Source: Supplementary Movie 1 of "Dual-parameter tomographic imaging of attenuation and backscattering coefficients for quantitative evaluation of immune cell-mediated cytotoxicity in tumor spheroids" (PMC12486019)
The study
The authors grow spheroids of BT474 cells, a HER2-positive human breast cancer line, expose them to a drug or to HER2-targeted CAR T cells, and follow them with label-free optical coherence tomography. Fluorescence imaging is used for comparison.

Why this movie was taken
It is one of three live-imaging movies (Movies 1-3) of spheroids in medium with propidium iodide (PI). Spheroids were seeded at 500 cells per well. The grey image is transmitted light; red is PI, used here as a marker of dying or dead cells; green is the label for T cells where they were added. Conditions in the experiment were untreated, mock T cells and HER2 CAR T cells. The caption does not say which is shown; from the movie order this is probably the untreated one, but that is not certain. Frames were taken every 10 min on a Leica THUNDER imager at 37 °C; the printed clock runs from 0 to about 13 h 50 min. Scale bar 100 µm.

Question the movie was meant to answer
Does the PI signal in the spheroid change over time, when and where, and are T cells present?

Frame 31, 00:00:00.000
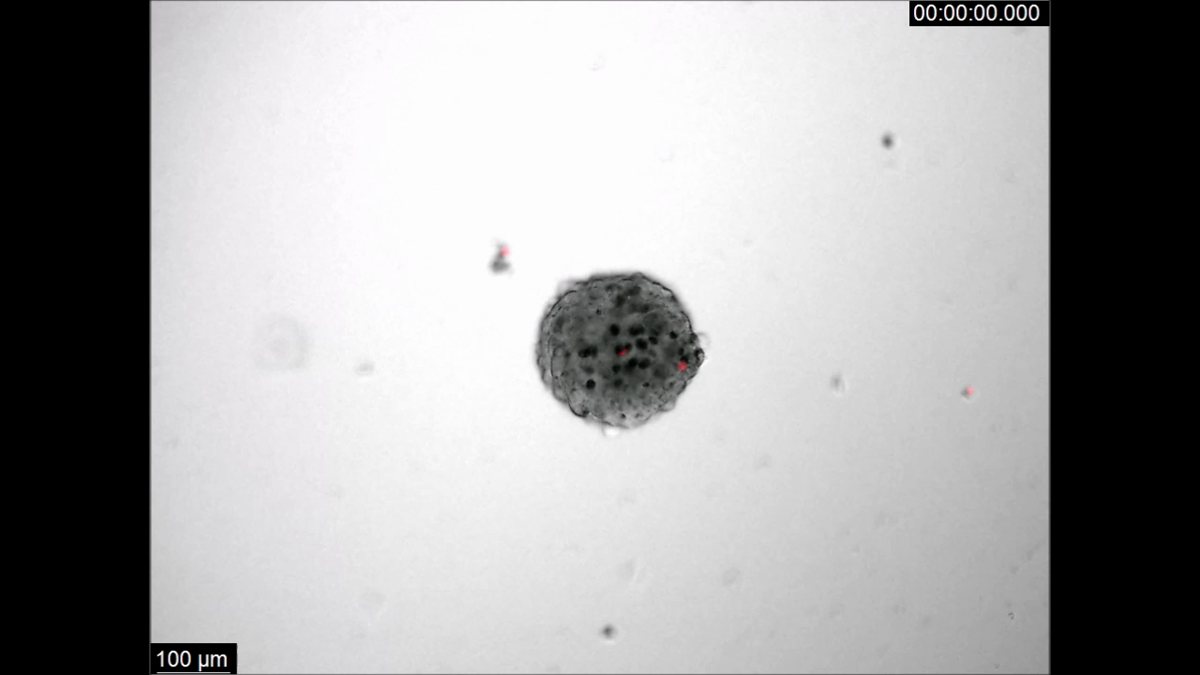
BT474 cells carrying high levels of HER2 have packed into a compact spheroid, a small tumour model held together by cell-cell adhesion and fed only by diffusion from the medium. Its diameter is about 210 µm, so its radius is about half the roughly 230 µm at which oxygen just reaches the centre in another tumour line (PMC3899881), and a large necrotic core is not expected.

Propidium iodide enters cells whose plasma membrane has failed and fluoresces on binding nucleic acid, so it reports late death rather than its onset. The experiment asks whether such death spreads. The movie's opening card names this spheroid untreated, so it is the control: HER2 CAR T cells would bind HER2 and kill with perforin and granzymes, but here only background turnover should appear.

At time zero most of the spheroid excludes the dye: its outline is smooth and cohesive, and only two small PI-positive spots show, one near the centre in projection and one near a slightly ragged edge. The dense, rounded bodies inside are mostly PI-negative; they may be condensed dying cells, old corpses with degraded DNA or compact living cells, and poor dye penetration could hide some death. Two PI-positive fragments or cells lie apart in the medium. No labelled T cells are visible, as expected for this condition.

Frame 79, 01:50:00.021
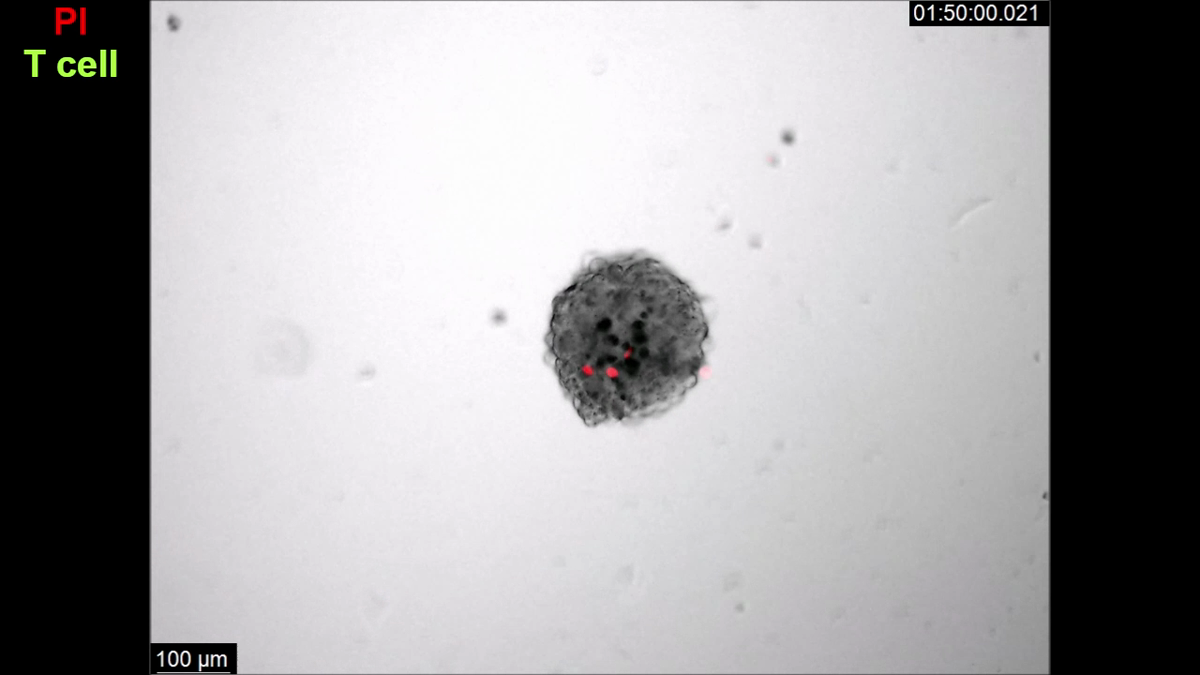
One more BT474 cell loses membrane integrity, while the spheroid as a whole turns. A PI spot between the central spot and the one near the ragged edge is barely detectable at 20 min, bright at 30 min, and then persists, as expected once dye binds nucleic acid in a permeable cell. The neighbouring dense bodies keep their pattern through that step, so rupture is likelier than a dead cell rolling into focus. The cell near the ragged edge also brightens almost twofold in the first 20 min, so it was probably still filling with dye, although slight focus change could contribute. The rim spot probably isn't a local death: a PI-positive clump approached from the medium, disappeared as this spot appeared, and was then carried round with the surface.

The ragged edge and internal PI spots travel together, turning clockwise by roughly 115°, fastest between 30 and 70 min and then slowing, so the spots' new places don't mean death is spreading. With loose fragments also drifting, passive rotation in moving medium seems likelier than collective migration.

The rim looks bumpier, perhaps from cell rounding or a changed viewing angle. Still, no labelled T cells appear, and most of the spheroid excludes PI, fitting background turnover.

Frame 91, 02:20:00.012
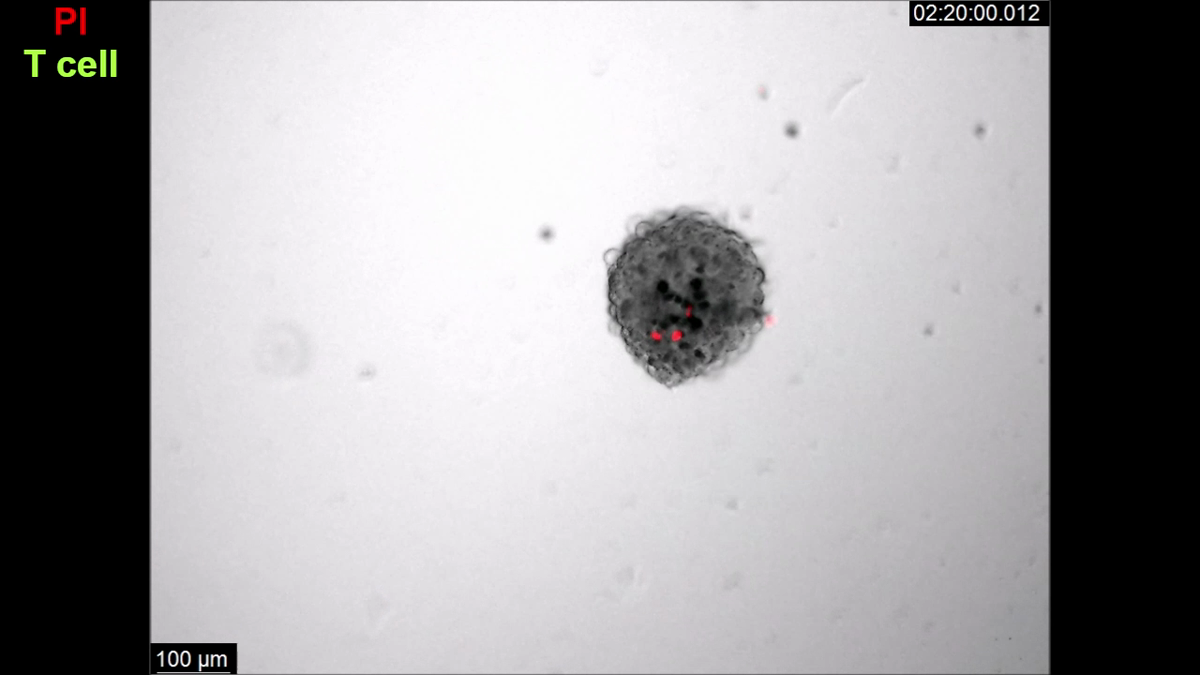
The same few dead BT474 cells remain PI-positive and no additional cell clearly takes up dye, so membrane failure isn't spreading detectably over these 30 min. Three internal spots and the rim clump persist, and the rest of the spheroid still excludes PI.

The spheroid shifts by nearly half its own diameter and its pointed edge swings back anticlockwise by roughly 10-15°, reversing the earlier turn. Neighbouring particles move by different amounts, which stage drift alone cannot explain and which supports passive motion in the medium. The internal spots also draw slightly closer together in projection, probably through tilting rather than compaction, because the overall diameter hardly changes.

The PI-positive clump stays with the surface as it turns, consistent with captured debris or a dead cell adhering there. A rounded body now bulges from the opposite rim without PI; it may be a loosely attached cell or a bleb, or simply a newly exposed contour. No labelled T cells appear.

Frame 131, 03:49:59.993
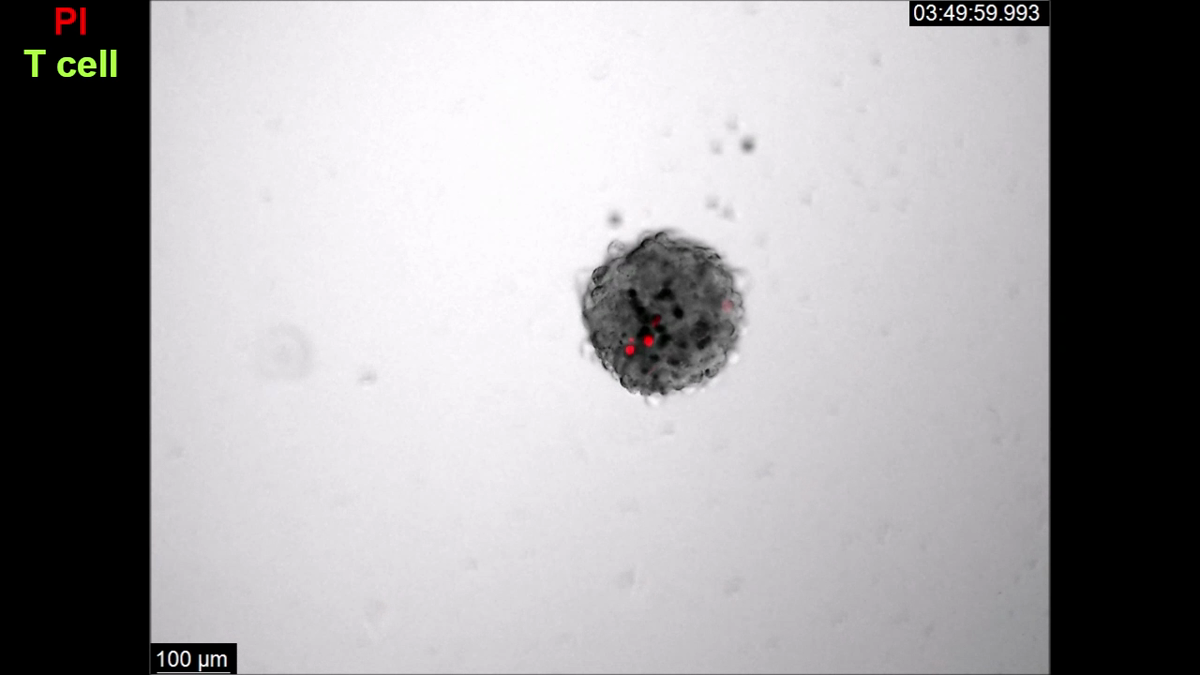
BT474 cells hold their membranes intact for another 90 min: the two brightest dead cells stay PI-positive, and the rest of the spheroid largely excludes dye. One very faint extra spot appears beside them from about 3 h. It could be a fragment or a cell just becoming permeable, or an older corpse turned into view, so it is weak evidence for new death. The third internal spot dims, probably through depth or degraded nucleic acid, since a ruptured cell doesn't recover.

The spheroid mostly rolls between 2 h 30 and 3 h, then nearly settles. The paired dead cells turn anticlockwise by roughly 25° overall, while the rim clump passes from the outline to overlie the spheroid, faint and blurred. Tilting therefore also explains why the pointed edge vanishes and the outline looks rounder; real compaction isn't needed.

Loose PI-negative bodies drift closer, possibly gathering at a low point in the well. None carries the T-cell label, so nothing suggests immune attack.

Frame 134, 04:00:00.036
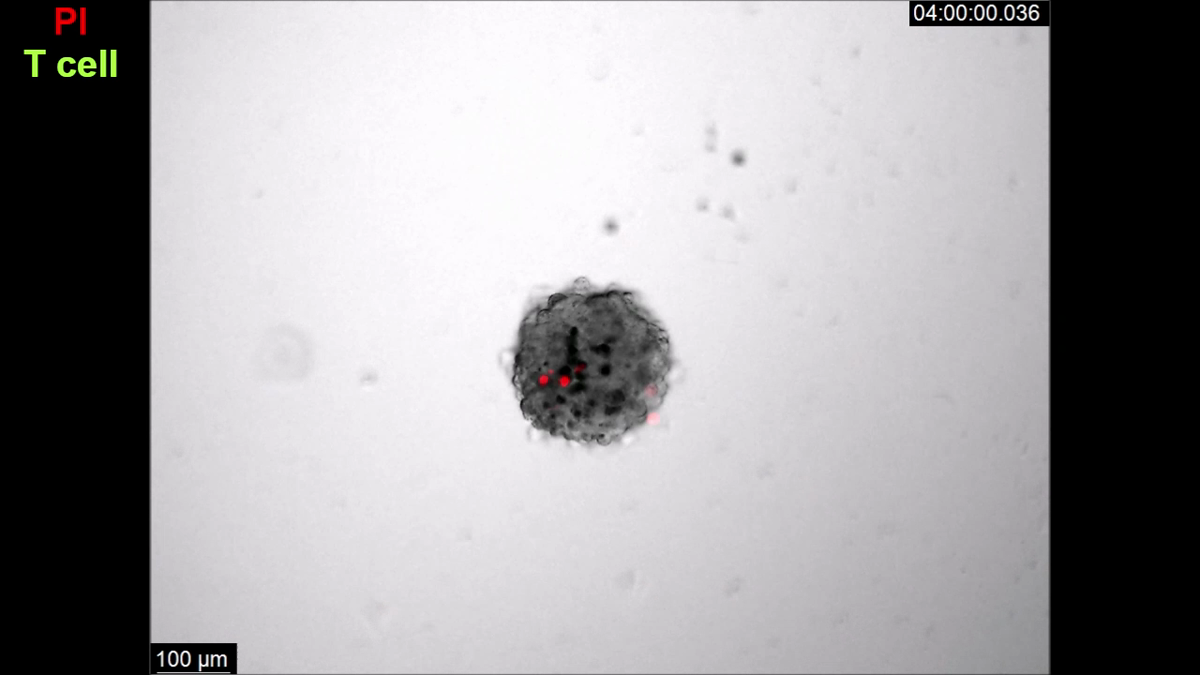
Passive motion dominates again. The BT474 spheroid, nearly settled before, travels a little over half its diameter in 10 min and turns clockwise by roughly 25-30°. Its internal bodies, paired dead cells and a protruding rim cell keep their arrangement, so cell-cell contacts hold. Rolling across the well floor over that distance should have tilted this pattern strongly, so the spheroid probably slid or was carried by moving medium. Nearby loose bodies move much less, which argues against stage drift.

The existing PI-positive cells persist, including the very faint spot beside the bright pair, which moves with them and so belongs to the spheroid. A new blurred PI signal appears just outside the rim, near the earlier clump. Allowing for rotation, nothing PI-positive occupied that place before. It is probably a dead cell or debris meeting the surface, though rapid rupture of a rim cell is possible. With no labelled T cell there, immune killing has no visible support.

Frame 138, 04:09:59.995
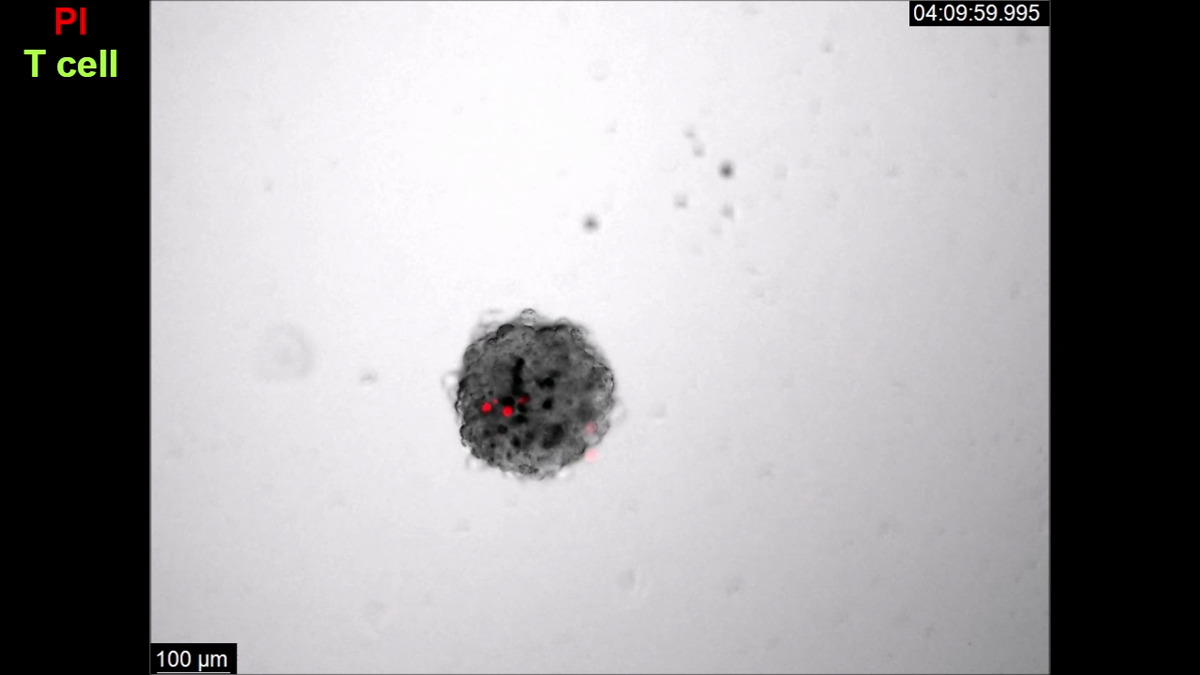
The BT474 spheroid is still being carried as one cohesive body, and no further cell loses membrane integrity. It moves about 85 µm in 10 min, some 40% of its diameter, while turning only about 5° clockwise. Epithelial cancer cells usually crawl at around 1 µm/min or less, so moving medium, or sliding on a sloping well floor, explains this better than migration. Nearby loose bodies also move, but less and in differing directions. The protruding rim cell and dense internal bodies keep their arrangement, so cell-cell adhesion withstands the motion and the spheroid has hardly tilted.

The bright pair of dead cells and the fainter spots beside them all remain PI-positive. The blurred signal that appeared at the rim travels and turns with the spheroid, so it is probably attached rather than drifting past. That fits captured debris, a stuck dead cell or a rim cell that ruptured in place, and doesn't separate them. No T-cell label appears.

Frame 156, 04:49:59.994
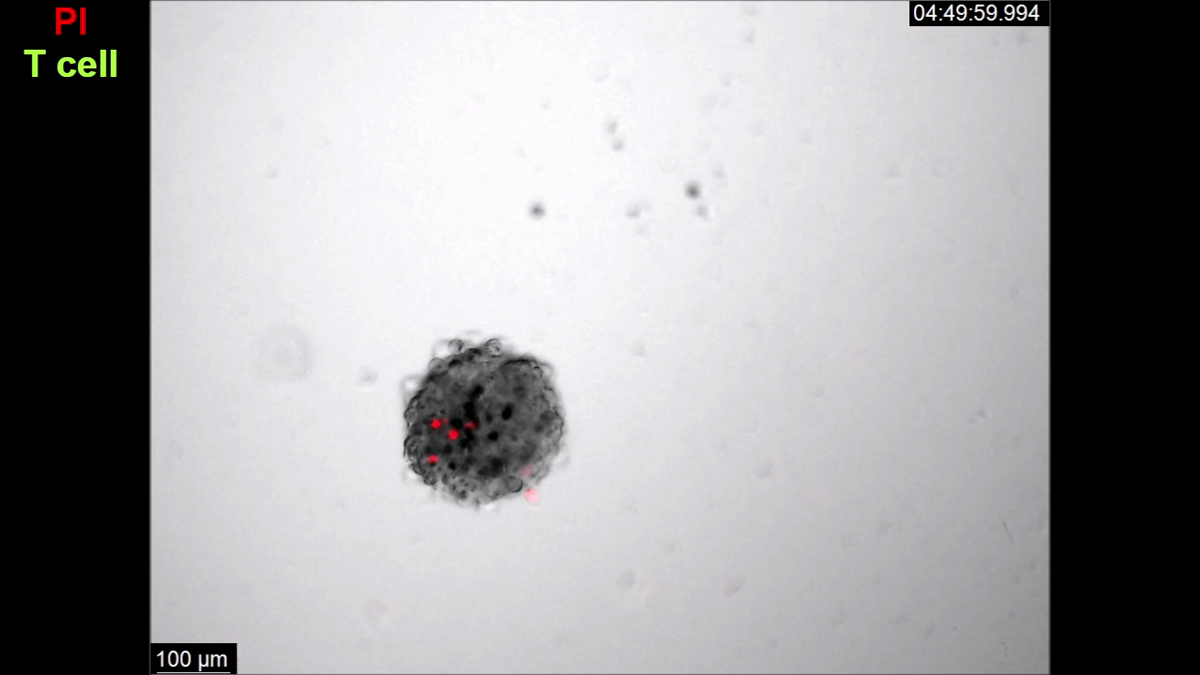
Another BT474 cell probably loses its membrane barrier. Between about 4 h 30 and 4 h 40 a bright PI spot appears just inside the rim, some 45 µm from the paired dead cells, and it is still there 10 min later. The neighbouring internal bodies largely keep their pattern, and no PI-positive fragment is seen approaching, so local rupture is likelier than a corpse rolling into view or debris landing. Because PI enters late, this cell's decline probably began earlier. No labelled T cell touches it, and an isolated death fits background turnover rather than a spreading front.

The spheroid's motion slows to roughly 2 µm/min while it gradually turns clockwise by 10-20°. Nearby loose bodies travel broadly the same way, consistent with passive drift. The attached PI-positive rim signal goes with it. More rounded, PI-negative profiles now protrude from the rim, including one beside that signal. They may be cells rounding or loosening, or blebs, but slight tilting could also expose them.

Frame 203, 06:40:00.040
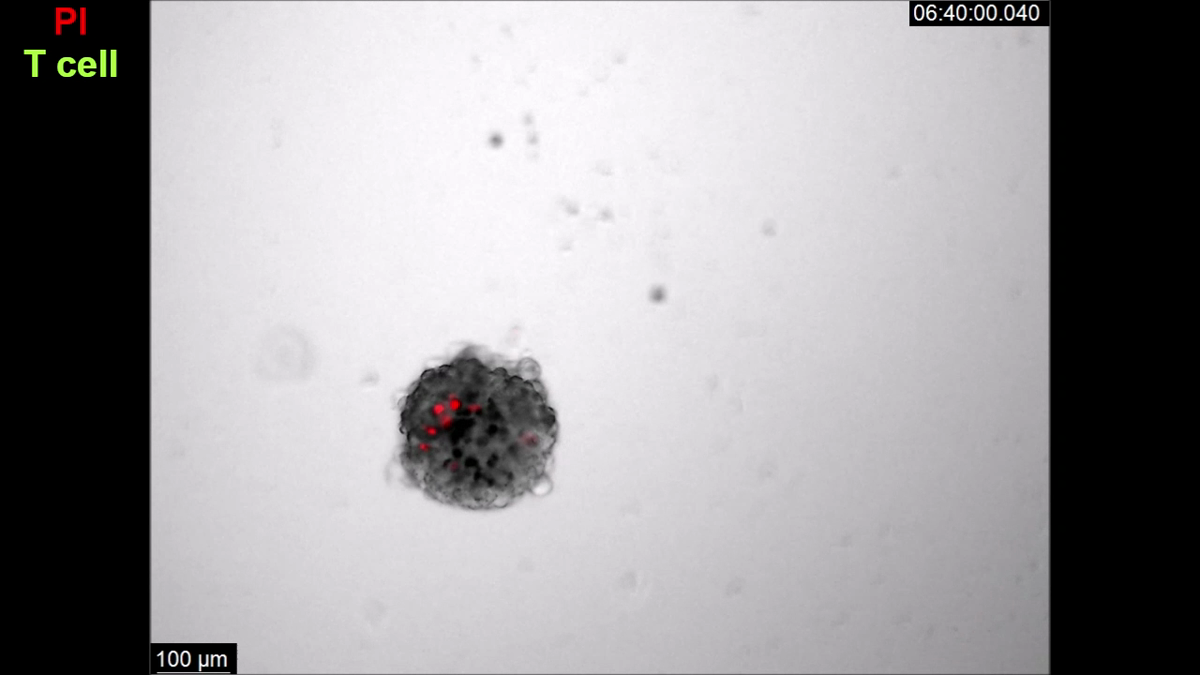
More BT474 cells are now PI-permeable: about six or seven internal spots show where four were clear before. One appears by 6 h while the spheroid tilts, so an older corpse may simply have been exposed. Another moderately bright spot beside the main group and a fainter one farther away appear between 6 h 20 and 6 h 40, when the existing spots largely keep their pattern. These are better evidence for recent membrane failure, though depth changes remain possible. The deaths stay scattered or loosely clustered, and most cells still exclude dye.

The spheroid turns anticlockwise by roughly 100° until 6 h, fastest after 5 h 20, then clockwise by 55-60°, with little net displacement. This reversal fits passive motion better than directed migration.

The blurred outer PI signal rides the rim until about 6 h, then appears faintly outside it, suggesting loosely attached debris or a dead cell coming free. Rounded PI-negative cells or blebs still protrude, and no labelled T cells appear.

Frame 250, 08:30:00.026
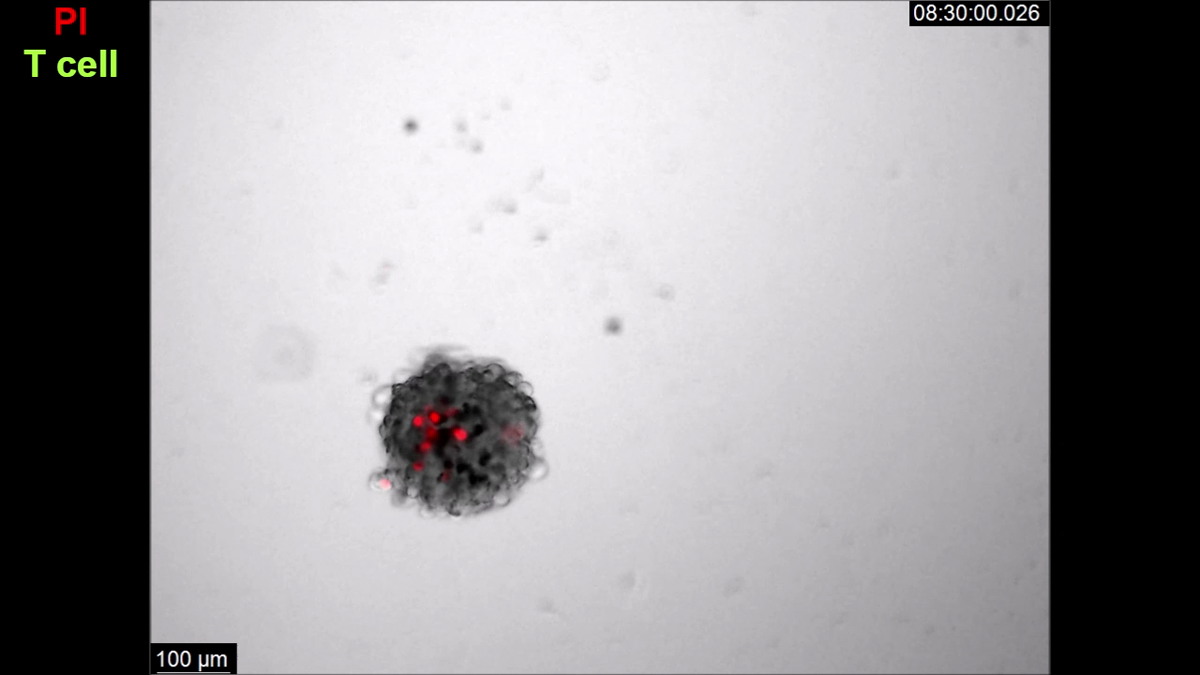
BT474 cells continue to die one at a time, and the clearest new case lies deep in projection. Between 7 h 50 and 8 h a PI spot about 40 µm from the original bright pair goes from barely detectable to as bright as that pair, and it persists to 8 h 30. The spheroid turns by about 10° and tilts slightly in the same 10 min, with older spots shifting some 10 µm relative to one another, so a deeper corpse coming into view is not excluded. Because the older spots remain recognisable and the gain is so abrupt, recent membrane failure is still likelier. The deaths remain loosely clustered, which could reflect local stress or chance, and a projection cannot place them in a core.

At the rim, small PI signals come and go from about 7 h 10. A rounded body first shows there at 8 h 20 and is clearly PI-positive by 8 h 30; it may be a shed, dying cell or debris that has just arrived. More clear, rounded profiles bulge from the surface, probably blebs or loosening cells.

Over the whole interval the spheroid shifts only about 25 µm and ends with little net rotation. The faint PI-positive material outside it drifts farther away, supporting the idea that it came free. No labelled T cells appear, so these deaths have no visible immune cause.

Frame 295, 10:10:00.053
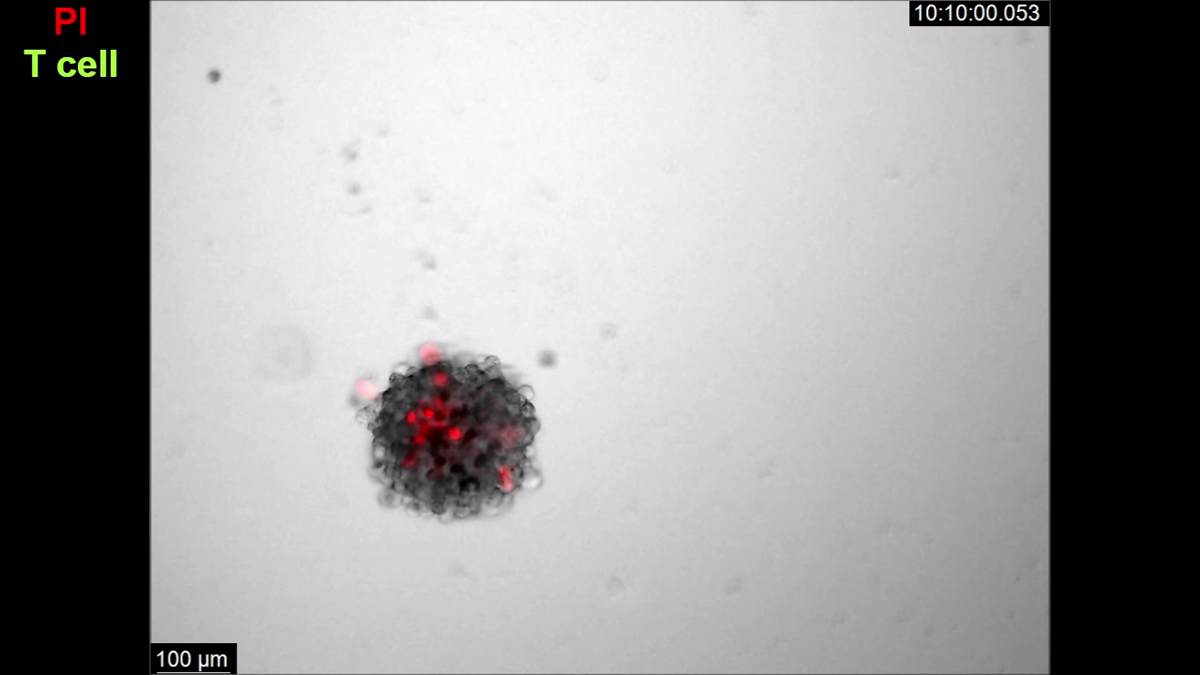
BT474 cells now lose membrane integrity in several places within less than an hour, so death may be speeding up. By 9 h 30 an elongated PI signal appears inside the rim and a blurred one appears at the ragged surface roughly 190 µm away. By 10 h a third lies just inside that surface signal, and PI also strengthens diffusely around the central bright cell, so the PI-positive share of the interior roughly doubles over the interval. The spheroid barely moves or turns and the older spots keep their arrangement, favouring local rupture over rolling. The elongated signal may be two neighbouring cells or a broken-up nucleus, the diffuse one probably deeper cells out of focus, and the blurred surface one could still be landed debris.

Widely separated sites argue against a single spreading front. No labelled T cells appear, so local stress, ageing of damaged cells or repeated illumination are possible causes.

The PI-positive body at the rim lifts off by about 8 h 50 with dark debris beside it. It drifts some 130 µm around the nearly still spheroid, up to about 40 µm from its edge, then hovers close to the rim again, so it is a loose dead cell or debris rather than an anchored rim cell. Nearby loose bodies drift too, consistent with moving medium.

